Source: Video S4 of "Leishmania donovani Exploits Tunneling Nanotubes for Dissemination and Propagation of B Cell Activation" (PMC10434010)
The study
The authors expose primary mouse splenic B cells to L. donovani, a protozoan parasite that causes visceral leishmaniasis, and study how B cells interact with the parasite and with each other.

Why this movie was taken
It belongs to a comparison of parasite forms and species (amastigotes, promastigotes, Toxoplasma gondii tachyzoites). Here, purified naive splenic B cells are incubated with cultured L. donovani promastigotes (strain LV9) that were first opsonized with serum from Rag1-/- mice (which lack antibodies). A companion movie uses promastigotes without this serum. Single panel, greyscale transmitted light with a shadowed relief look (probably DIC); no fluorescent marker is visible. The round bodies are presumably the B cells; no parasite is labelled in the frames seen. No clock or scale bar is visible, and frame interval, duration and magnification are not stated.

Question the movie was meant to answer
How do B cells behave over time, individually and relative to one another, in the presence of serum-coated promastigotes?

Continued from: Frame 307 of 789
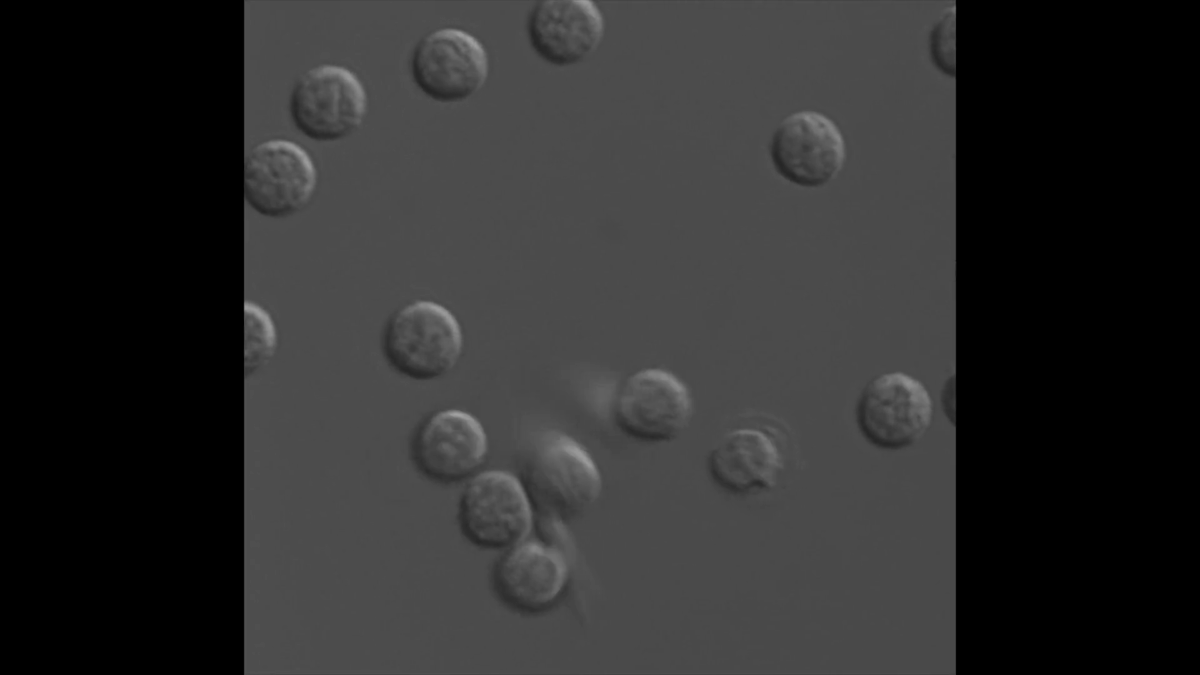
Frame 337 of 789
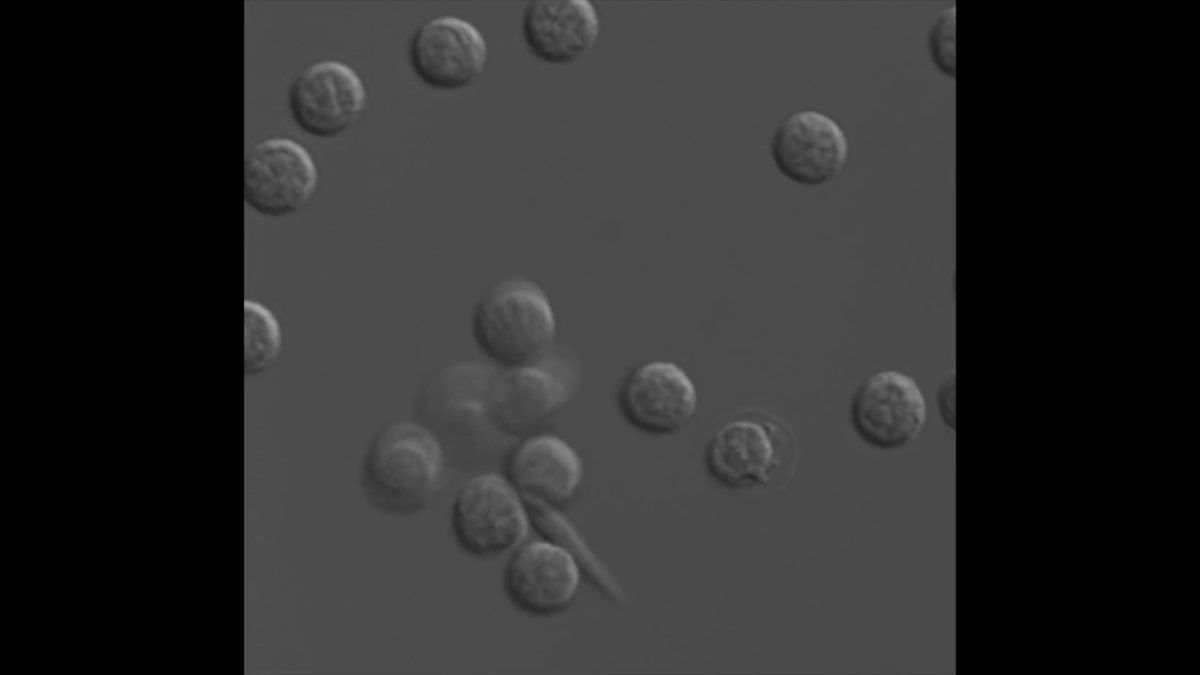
The promastigote has probably snared another B cell. It first throws its two outer B cells across to the formerly free neighbour; they arrive deeply blurred, then return slowly toward focus beside it. A faint line between them and the hub may be the flagellum. One outer cell then moves back to rest against a hub cell, while the other and the neighbour shift together by a similar distance. That shared motion suggests a link, so stirring alone, my earlier reading of this neighbour, now looks insufficient, although whether it touches the flagellum or another B cell is unresolved.

A fast stroke ends the pause: all three cells jump, two fading far out of focus, and their identities become uncertain. The parasite body pivots again, its tapered rear swinging away from the lowest hub cell while its other end stays between the upper two, so the firmest grip is probably near the flagellar end.

The outlying cell drifted away before being jolted, so its earlier approach was not stable attachment. No B cell shows a leading edge.

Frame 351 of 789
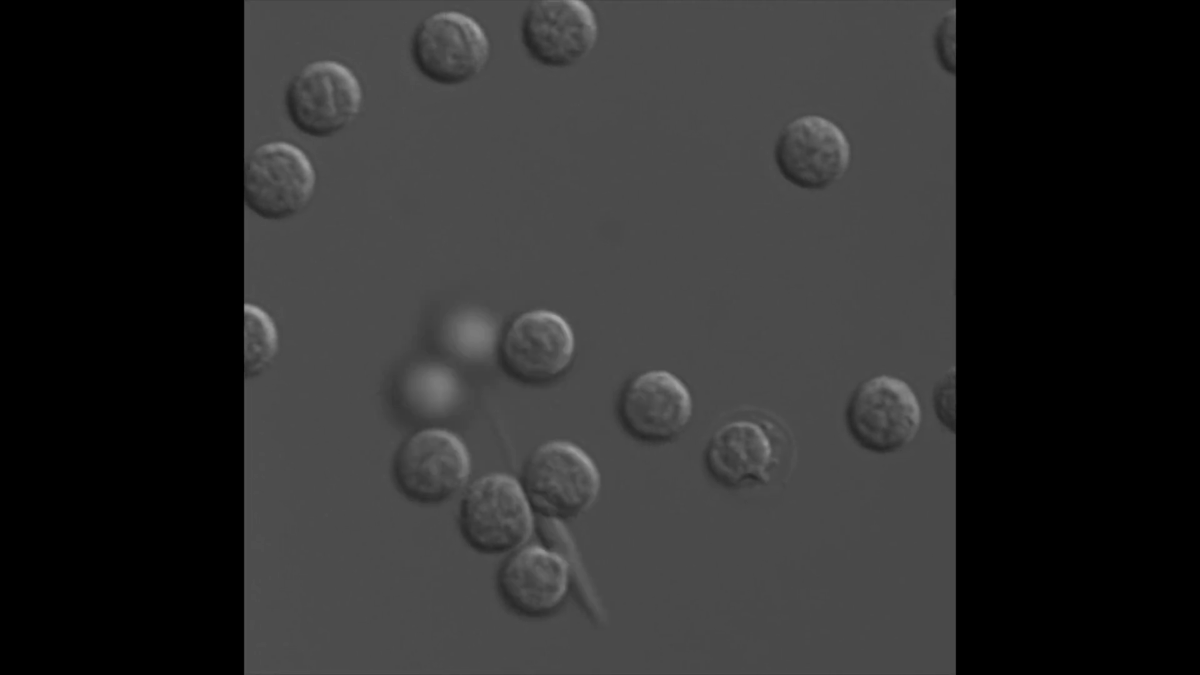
The promastigote's flagellum is probably now visible driving the two outer B cells. They first come partway back toward focus between the hub and the neighbouring B cell, then drop deep out of focus and swing rapidly to the opposite side. As they arrive, a thin filament runs from between the two upper hub cells toward them. It lines up with the parasite's B cell-facing end, supporting a flagellum there and making the tapered end its rear, although the attachment to either B cell is unresolved.

The neighbouring B cell drifts inward and comes into focus, but stays put during this last swing. "Snared" was therefore probably too strong: its link is slack, lost or was only brief contact.

The hub cells keep their grip as the parasite's rear pivots back. The upper one turns into focus with a creased edge beside the parasite, perhaps from membrane deformation at the contact or from overlap with the parasite. The B cells otherwise stay round, with no sign of crawling.

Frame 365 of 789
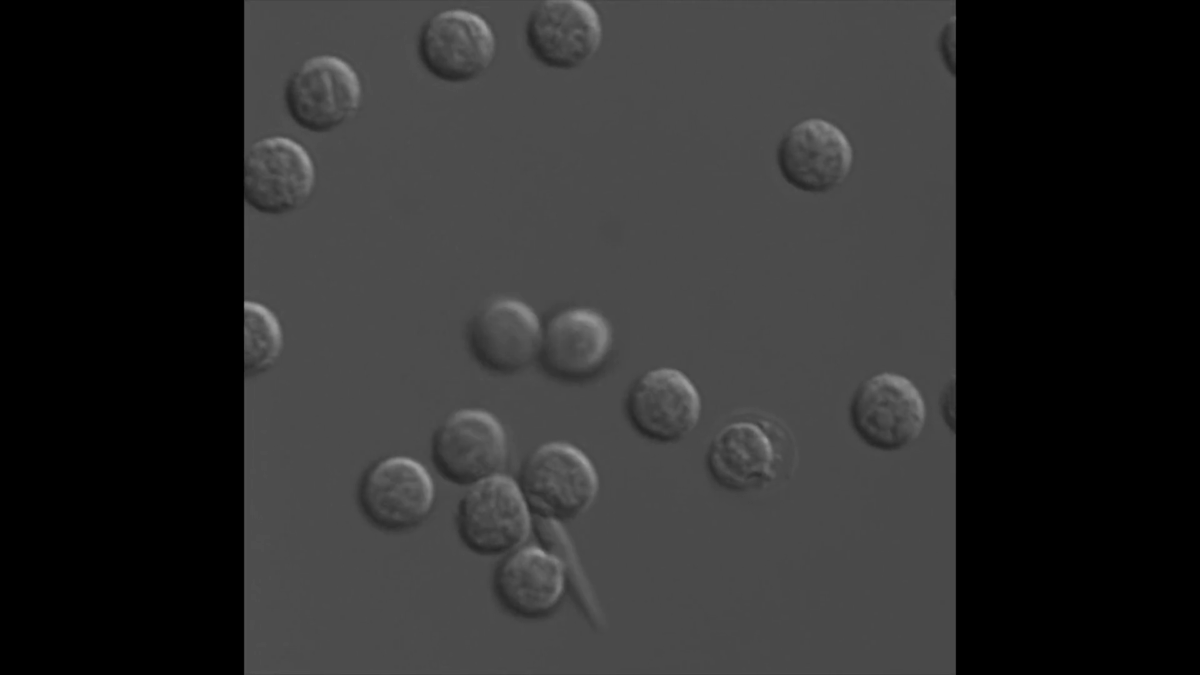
The promastigote's two outer B cells now part, so they are probably not tightly bound to each other. Together they first rise toward focus while the thin filament fades from view. One then drops back and comes to rest, nearly in focus, against a hub cell, whereas the other stays beside the neighbouring B cell.

That outer cell and its neighbour then shift sideways by similar distances, fastest at the end, and the neighbour tips out of focus. Other free cells move much less, so my doubt about the neighbour being snared was premature: some link probably remains, either through B cell–B cell adhesion or a shared flagellum, although pushing is possible.

The parasite body and hub cells barely move, again placing the motor in the flagellum. The crease beside the parasite persists, slightly favouring a real contact deformation. The outlying B cell drifts away before the returning cell gets close, which suggests it is free again.

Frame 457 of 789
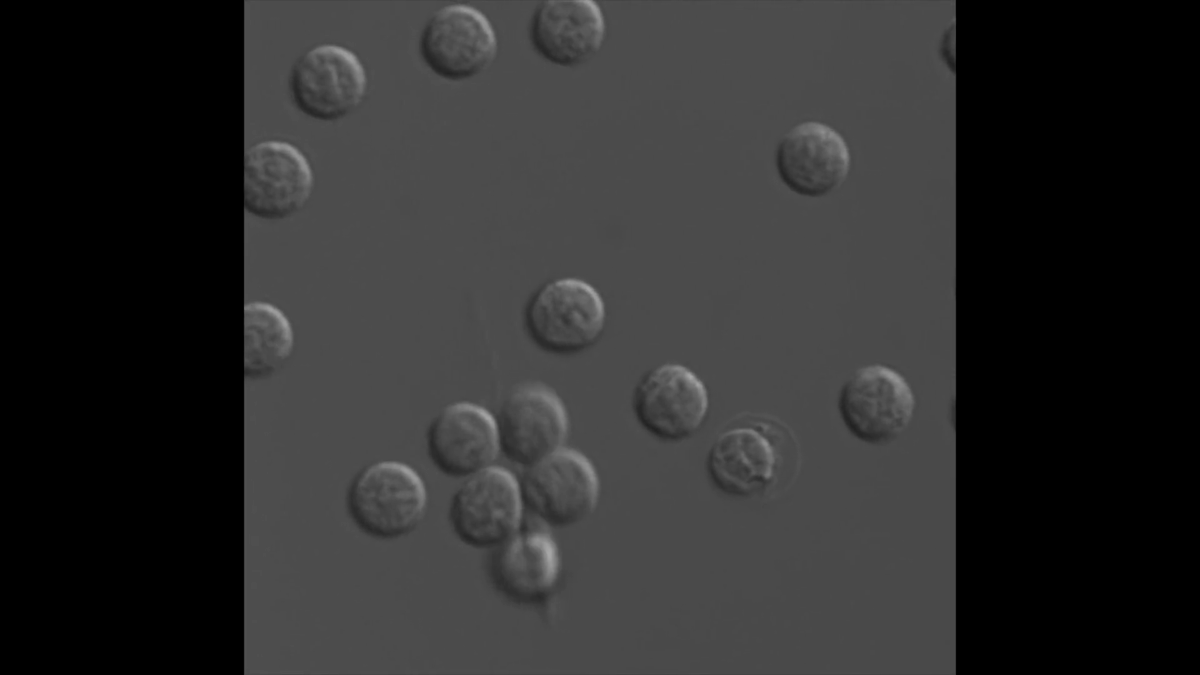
The promastigote has probably drawn its last swinging B cell back into the cluster, and its flagellum has then quietened. That cell leaves its neighbour and moves steadily over about one cell diameter, unlike the earlier jumps, to settle beside the two upper hub cells, making a compact group of five B cells. The neighbour stays behind, in focus and nearly still, so the link I inferred between them was brief or has broken.

While the cell is still approaching, a thin filament, probably the flagellum, comes into view beside it with a free, moving end. It emerges between the two upper cells and extends well beyond them, so this B cell is no longer held at the tip. It may have slid toward the flagellar base or been caught by the other B cells; the movie cannot tell which.

The five cells then stay packed for much longer than after earlier strokes, which could mean growing adhesion or simply less pulling. The parasite body slowly pivots beneath the lowest B cell, which tilts out of focus without letting go. One hub cell keeps a flattened side toward the parasite, fitting sustained contact. The outlying cell stays separate.

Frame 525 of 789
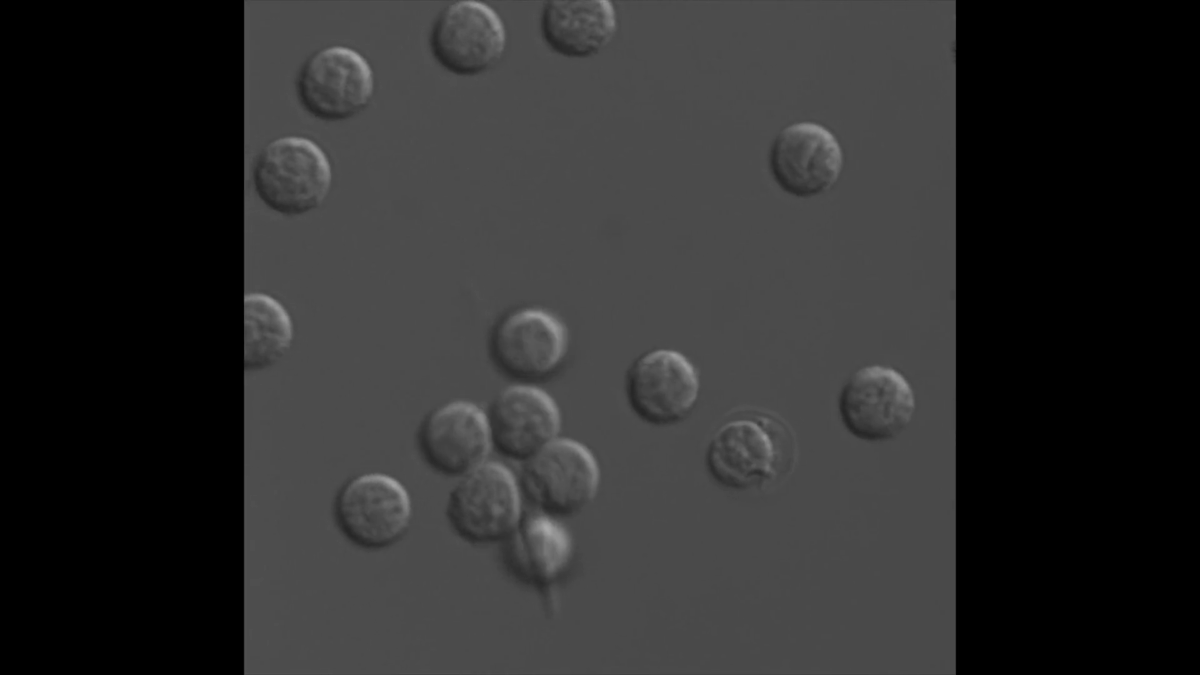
The promastigote is probably drawing the neighbouring B cell toward the cluster, after a long quiet spell. That cell drifts slowly inward at first, then abruptly tips out of focus, drops toward the uppermost clustered cell and comes partly back into focus almost touching it. It stays round with no leading edge and moves farther than most free cells, so an outside pull fits better than crawling or bulk drift. The presumed flagellum lies beside its path but fades from view before the sudden shift, and its contact with this cell is never resolved. My "brief or broken" link now looks doubtful; it may have been slack or re-formed.

The other five B cells stay packed and shift only slightly, which favours stable adhesion, although no strong stroke has tested it. The parasite body rocks against the lowest B cell, which stays out of focus but attached, with the tapered rear still projecting. The outlying cell drifts away, again appearing free.

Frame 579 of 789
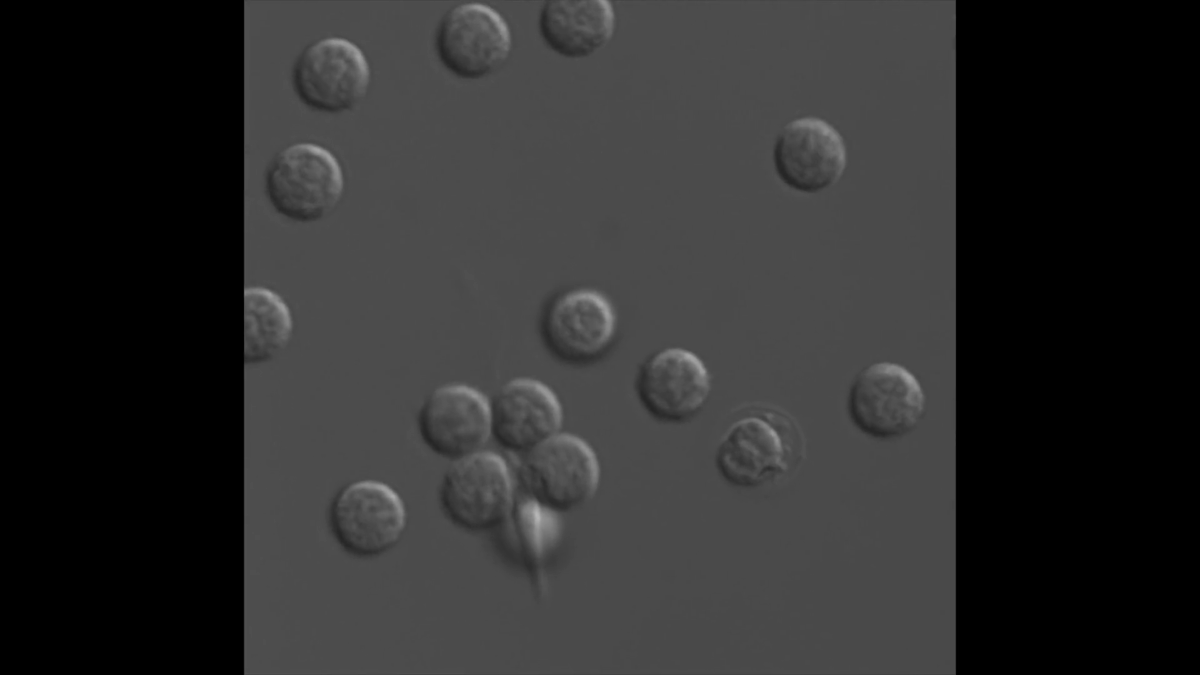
The promastigote keeps its five B cells together, but the neighbouring B cell escapes, so last note's "drawing toward the cluster" was at most a brief pull. That cell retreats from the uppermost clustered cell, quickest at first and then more slowly, opening a wide gap. It travels several times farther than most free cells yet stays round and slightly out of focus, which suggests release, a gentle push or local flow rather than crawling. The presumed flagellum reappears faintly between the two upper clustered cells and does not follow it, arguing against firm attachment to that filament.

Early on, the two upper cells briefly blur and then return to focus still packed with the others, probably after a weak flagellar stroke. Their contacts survive this small test, though the forces are milder than in earlier swings.

The parasite body comes into sharper focus against the lowest B cell, which sinks deeper out of focus without separating. Its other end threads between hub cells in line with the filament, strengthening the view that B cells are held around the flagellar base.

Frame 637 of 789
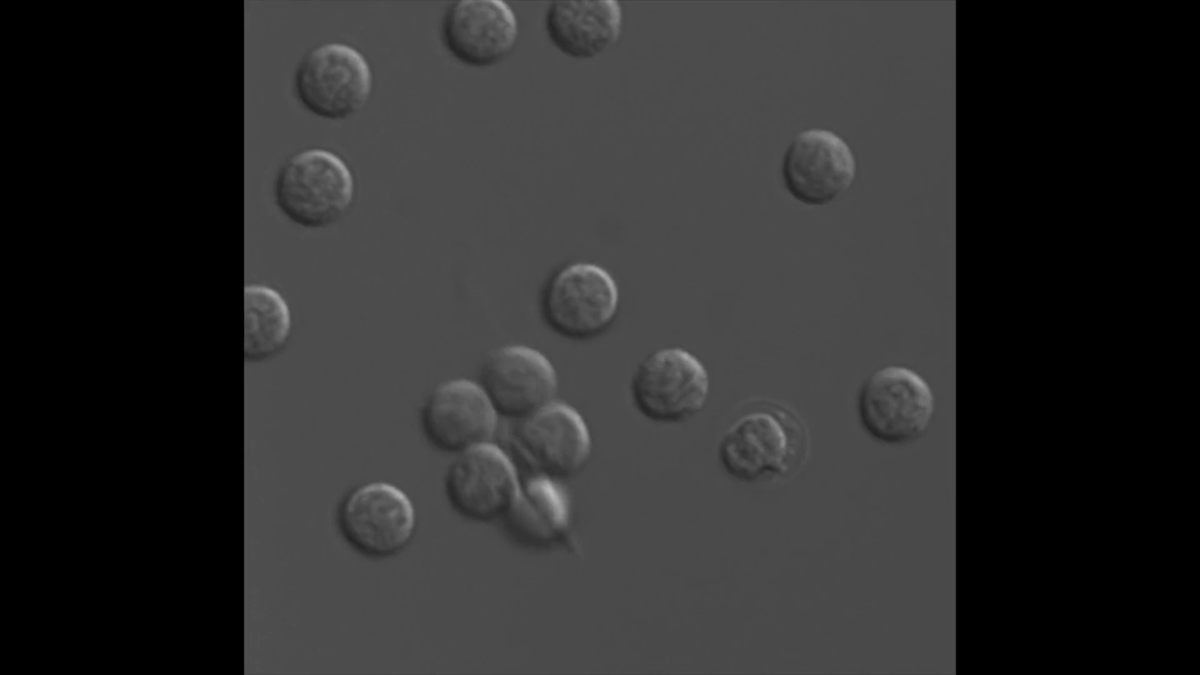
The promastigote is now turning its whole B cell cluster, and the contacts bend without breaking. The presumed flagellum first shows more clearly between the two upper cells, and those cells and the right-hand hub cell briefly blur, probably from a weak stroke. After a pause, the two right-hand cells ride upward by about half a cell diameter while the left-hand pair barely moves, and the parasite's tapered rear swings the same way. This shared rotation suggests that parasite and B cells move as one loosely jointed unit.

All five cells stay together, but the upper pair tilts apart and the middle opens, exposing the parasite's thin front between them. Anchorage to the parasite, plus flexible B cell–B cell contact, fits better than rigid packing.

The neighbouring B cell retreats as the uppermost cell advances, keeping a similar gap; displaced fluid could explain this better than a tether. The outlying cell merely drifts with other free cells. None shows a leading edge.

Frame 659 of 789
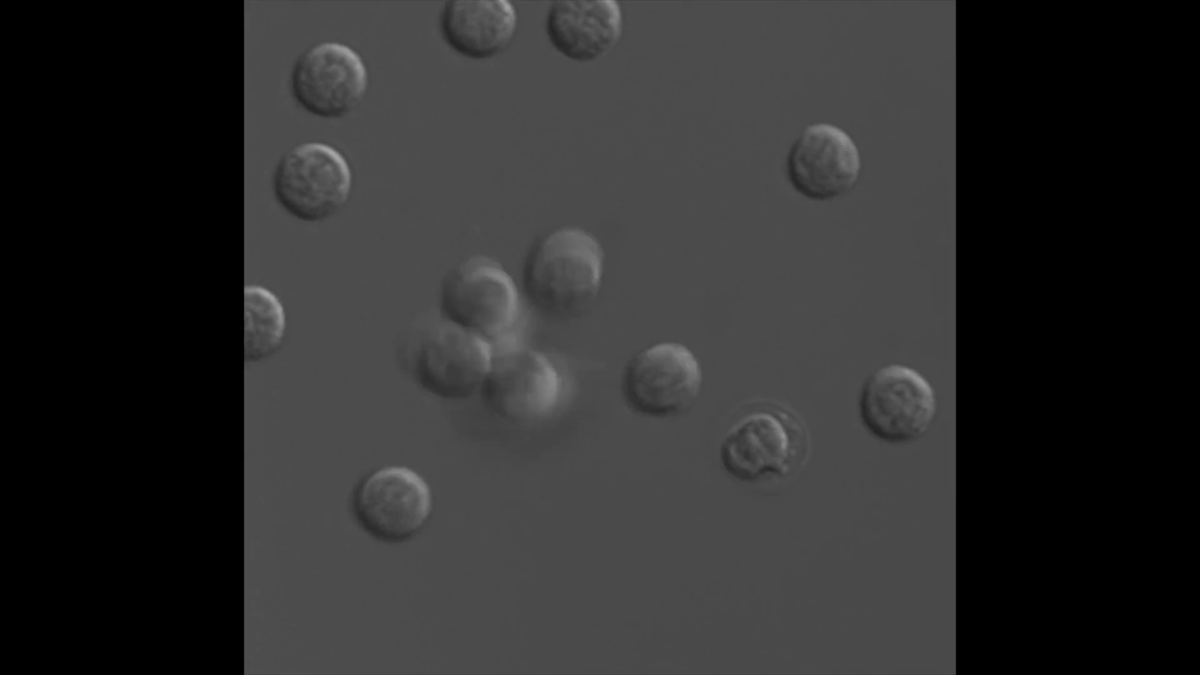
The promastigote has probably restarted strong flagellar beating and is now hauling the whole cluster, not just its outer B cells. The B cells first rock gently in place; then, late in the interval, the group abruptly shifts by roughly a cell diameter toward the flagellar side, with doubled edges that suggest fast movement. In other work, *Leishmania* promastigotes swim flagellum-first, so this direction fits propulsion by the parasite. The hub was therefore not firmly fixed to the substrate, despite staying put through earlier strokes.

Three clustered B cells still appear close or touching, so some contacts probably survive this stronger test. The lowest B cell, one other and the parasite body are no longer distinct; a haze beneath the group suggests that some have tipped far out of focus, so identities and losses remain uncertain.

The neighbouring B cell moves the same way, probably pushed or carried by fluid, while the outlying cell shifts toward the vacated space, fitting inflow behind the cluster. The dying cell hardly moves, arguing against bulk flow.

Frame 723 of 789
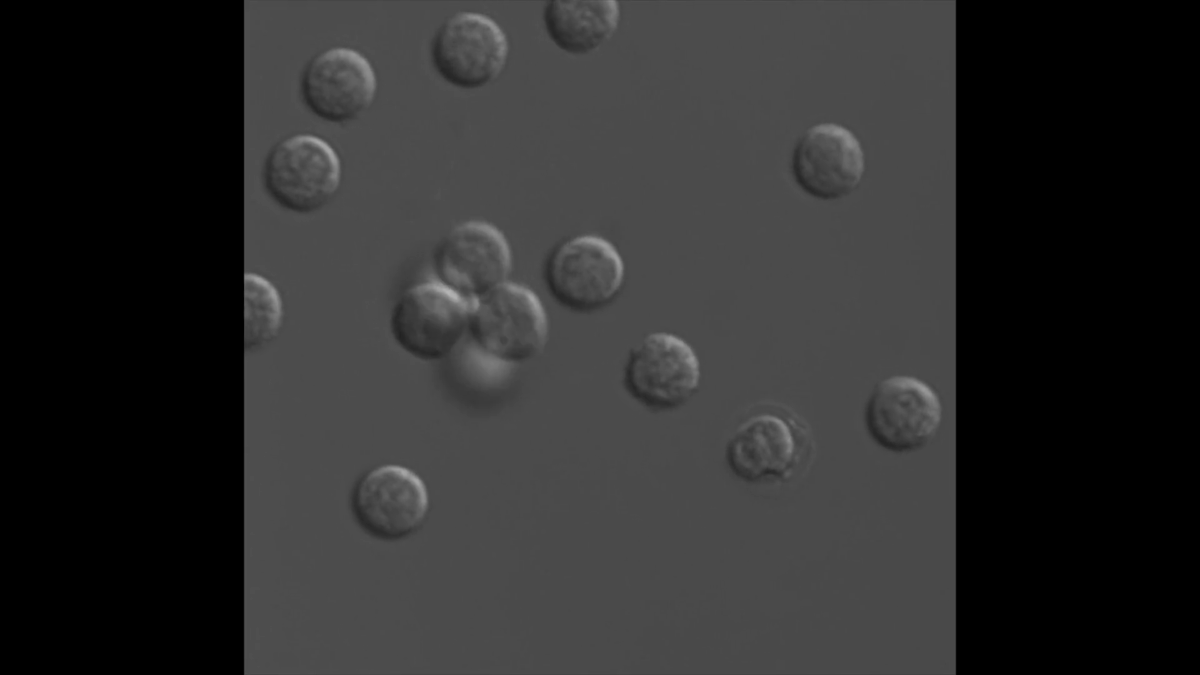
The promastigote's strong beating ends in a compact cluster, and the B cell contacts have probably survived it. The B cells first swing into a loose, partly blurred line, and even the separate B cell below is jolted, probably by stirred fluid. They then quickly regroup: three come into focus touching one another, while hazes beside and beneath them fit two more B cells at another depth. All five may therefore still be held, easing my worry about losses, though the hidden pair cannot be identified.

A small refractile spot sits where the three B cells meet, probably part of the parasite seen nearly end-on, and a faint filament runs beyond the upper cell. This again fits a parasite hub with its flagellum projecting outward.

After a long quiet spell, the right-hand clustered B cell shifts and loses its dented look, favouring rotation or overlap over lasting deformation, while the deep cell beneath becomes more visible. The neighbouring B cell remains separate, so proximity alone does not secure capture.

